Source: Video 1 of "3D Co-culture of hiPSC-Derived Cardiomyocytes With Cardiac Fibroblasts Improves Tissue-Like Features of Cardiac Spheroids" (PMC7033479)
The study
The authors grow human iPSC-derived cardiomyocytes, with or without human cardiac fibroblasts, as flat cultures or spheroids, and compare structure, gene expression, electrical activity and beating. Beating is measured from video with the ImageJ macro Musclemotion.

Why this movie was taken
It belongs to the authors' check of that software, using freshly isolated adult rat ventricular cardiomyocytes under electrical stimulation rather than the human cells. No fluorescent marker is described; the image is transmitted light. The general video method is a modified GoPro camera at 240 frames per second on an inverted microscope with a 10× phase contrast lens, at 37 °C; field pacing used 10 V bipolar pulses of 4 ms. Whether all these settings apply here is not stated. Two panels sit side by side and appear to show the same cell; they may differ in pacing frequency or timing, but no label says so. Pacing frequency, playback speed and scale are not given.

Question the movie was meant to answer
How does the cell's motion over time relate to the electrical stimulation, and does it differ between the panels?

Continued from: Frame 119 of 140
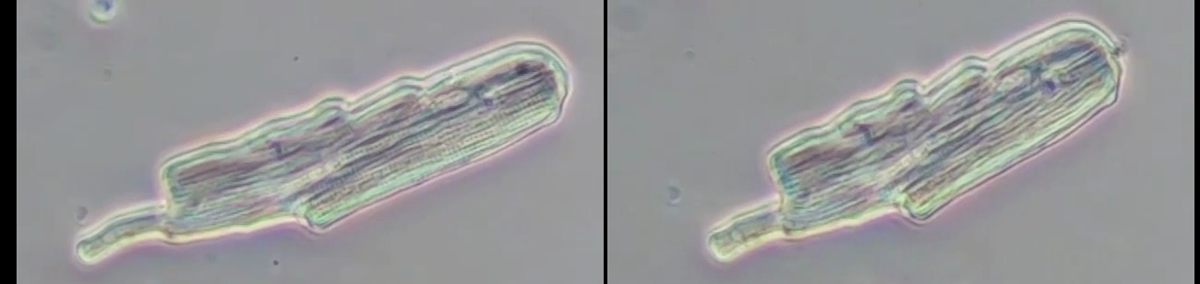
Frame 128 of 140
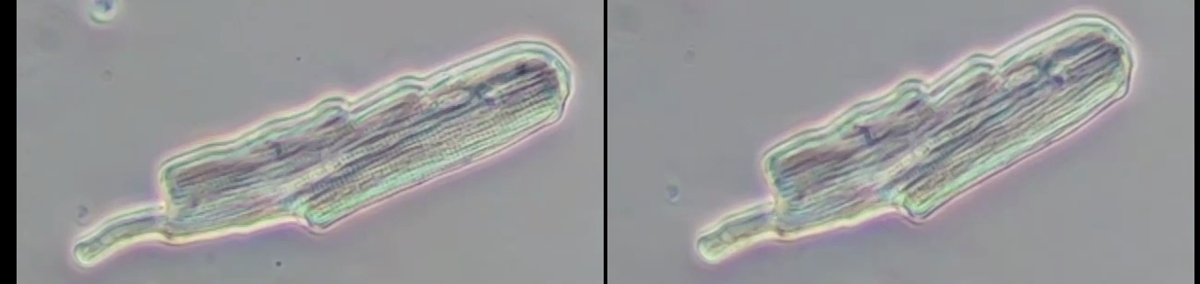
The right-hand cell relaxes from its tenth beat, rests and fires its eleventh, while the left-hand cell stays in diastole. The right-hand cell is still about 13 to 14% short at frame 119 and 12 to 13% short at 120, then only about 3 to 4% short at 121, a step made larger by a moment that seems to be missing from the recording. Cross-bridges probably detach cooperatively as SERCA lowers calcium, letting stored elastic strain extend the cell.

It never quite reaches a plateau: it keeps creeping outward through 126, starts to shorten slightly at 127 and has lost about 9% by 128. Its longest diastolic length here is about 1.5% below that at the start, while the left-hand cell's is essentially unchanged. In other rat ventricular myocytes, faster stimulation raises diastolic calcium (PMC5556151), so a few cross-bridges may stay attached between beats; calcium was not imaged here.

Neither cell shows local wrinkling, a travelling contraction or an after-twitch. That argues against large spontaneous calcium waves, which overloaded sarcoplasmic reticulum can produce, though smaller releases such as sparks would not be visible here. The left-hand cell also shows no partial response around 122, midway between its expected beats.

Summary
An adult rat ventricular myocyte, apparently the same cell in both panels, converts each presumed field pulse into one all-or-none twitch. In such cells, depolarisation opens L-type channels and ryanodine receptors, and the released calcium lets myosin shorten the sarcomeres. SERCA then lowers calcium and elastic elements restore length. Calcium and voltage were not imaged here.

In the right-hand panel, twitches began near frames 6, 19, 30, 43, 55, 67, 79, 92, 103, 116 and 128, about 12 frames apart. In the left-hand panel, they began near 14, 38, 62, 86 and 111, about 24 apart. One frame appears to be missing from the file before every 24th interval (at 25, 49, 73, 97 and 121). Allowing for that, the intervals are very even, about 12.6 and 25.3 frames. Both ends drew in together by about 13 to 14%, held briefly, then moved out more slowly than they had moved in, with each twitch taking about six frames. The slower rhythm mainly lengthened diastole. No alternans, fading, after-twitches or travelling waves were visible. The left-hand cell returned to the same resting length each time; the right-hand cell's crept down by about 1.5% over ten beats. The picture is black from frame 129, so a left-hand twitch expected soon afterwards cannot be seen.

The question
The movie answers this partly. The panels clearly differ in rhythm: the right-hand cell beats twice while the left-hand cell beats once, as frames 14 to 44 establish and 62 to 128 repeat. Twitch depth and course are similar. Regular intervals and near-synchronous movement of both ends favour one twitch per pulse, at double the pacing rate on the right. In another movie of this study, spheroids labelled as paced at 2 Hz also beat every 12.6 frames. If both movies play at the same speed, these panels show about 1 and 2 Hz, but this movie carries no label.

The pulses are not visible, so stimulus-to-motion delay cannot be measured, and missed captures on the left remain possible. If the panels are separate recordings, the five-frame lag between them has no physiological meaning.

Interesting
First, doubling the beat rate changed neither depth nor duration noticeably: the width at half-shortening was about 5.2 frames on the right and 5.3 on the left once missing frames are allowed for. In other rat myocytes, going from 0.5 to 2 Hz deepened shortening and sped relaxation (PMC2688131). I am fairly sure about depth, but a modest change in duration could hide in this coarse sampling. High-speed length recording with calcium imaging at several rates would test it.

Second, the right-hand cell was still creeping outward when each new beat began, and its resting length declined while the left-hand cell's did not (frames 5, 91 and 126). Rising diastolic calcium, reported in rat myocytes at faster rates (PMC5556151), could leave some cross-bridges attached. The drift is measurable and was not accompanied by a shift of the fixed speck or loss of focus, but it is small, partly in the narrow extension, and from one cell. Diastolic calcium imaging, and a return to the slow rate, would test the cause.

Third, cross-striations disappear whenever the cell is short, even when it is barely moving, and return on extension (frames 68 and 128 against 25). Closer sarcomere spacing near the limit of what the movie resolves, or thickening out of focus, could explain this. The pattern is solid, the cause uncertain. Focal stacks or labelled Z-discs would separate them.

Fourth, the stepped edge near mid-cell hardly moves while the parts on either side shorten by similar fractions, about 13 to 14%. It may be a weak attachment to the dish or simply the balance point of uniform shortening; I cannot tell which. Traction-force imaging, or a non-adhesive surface, would help.

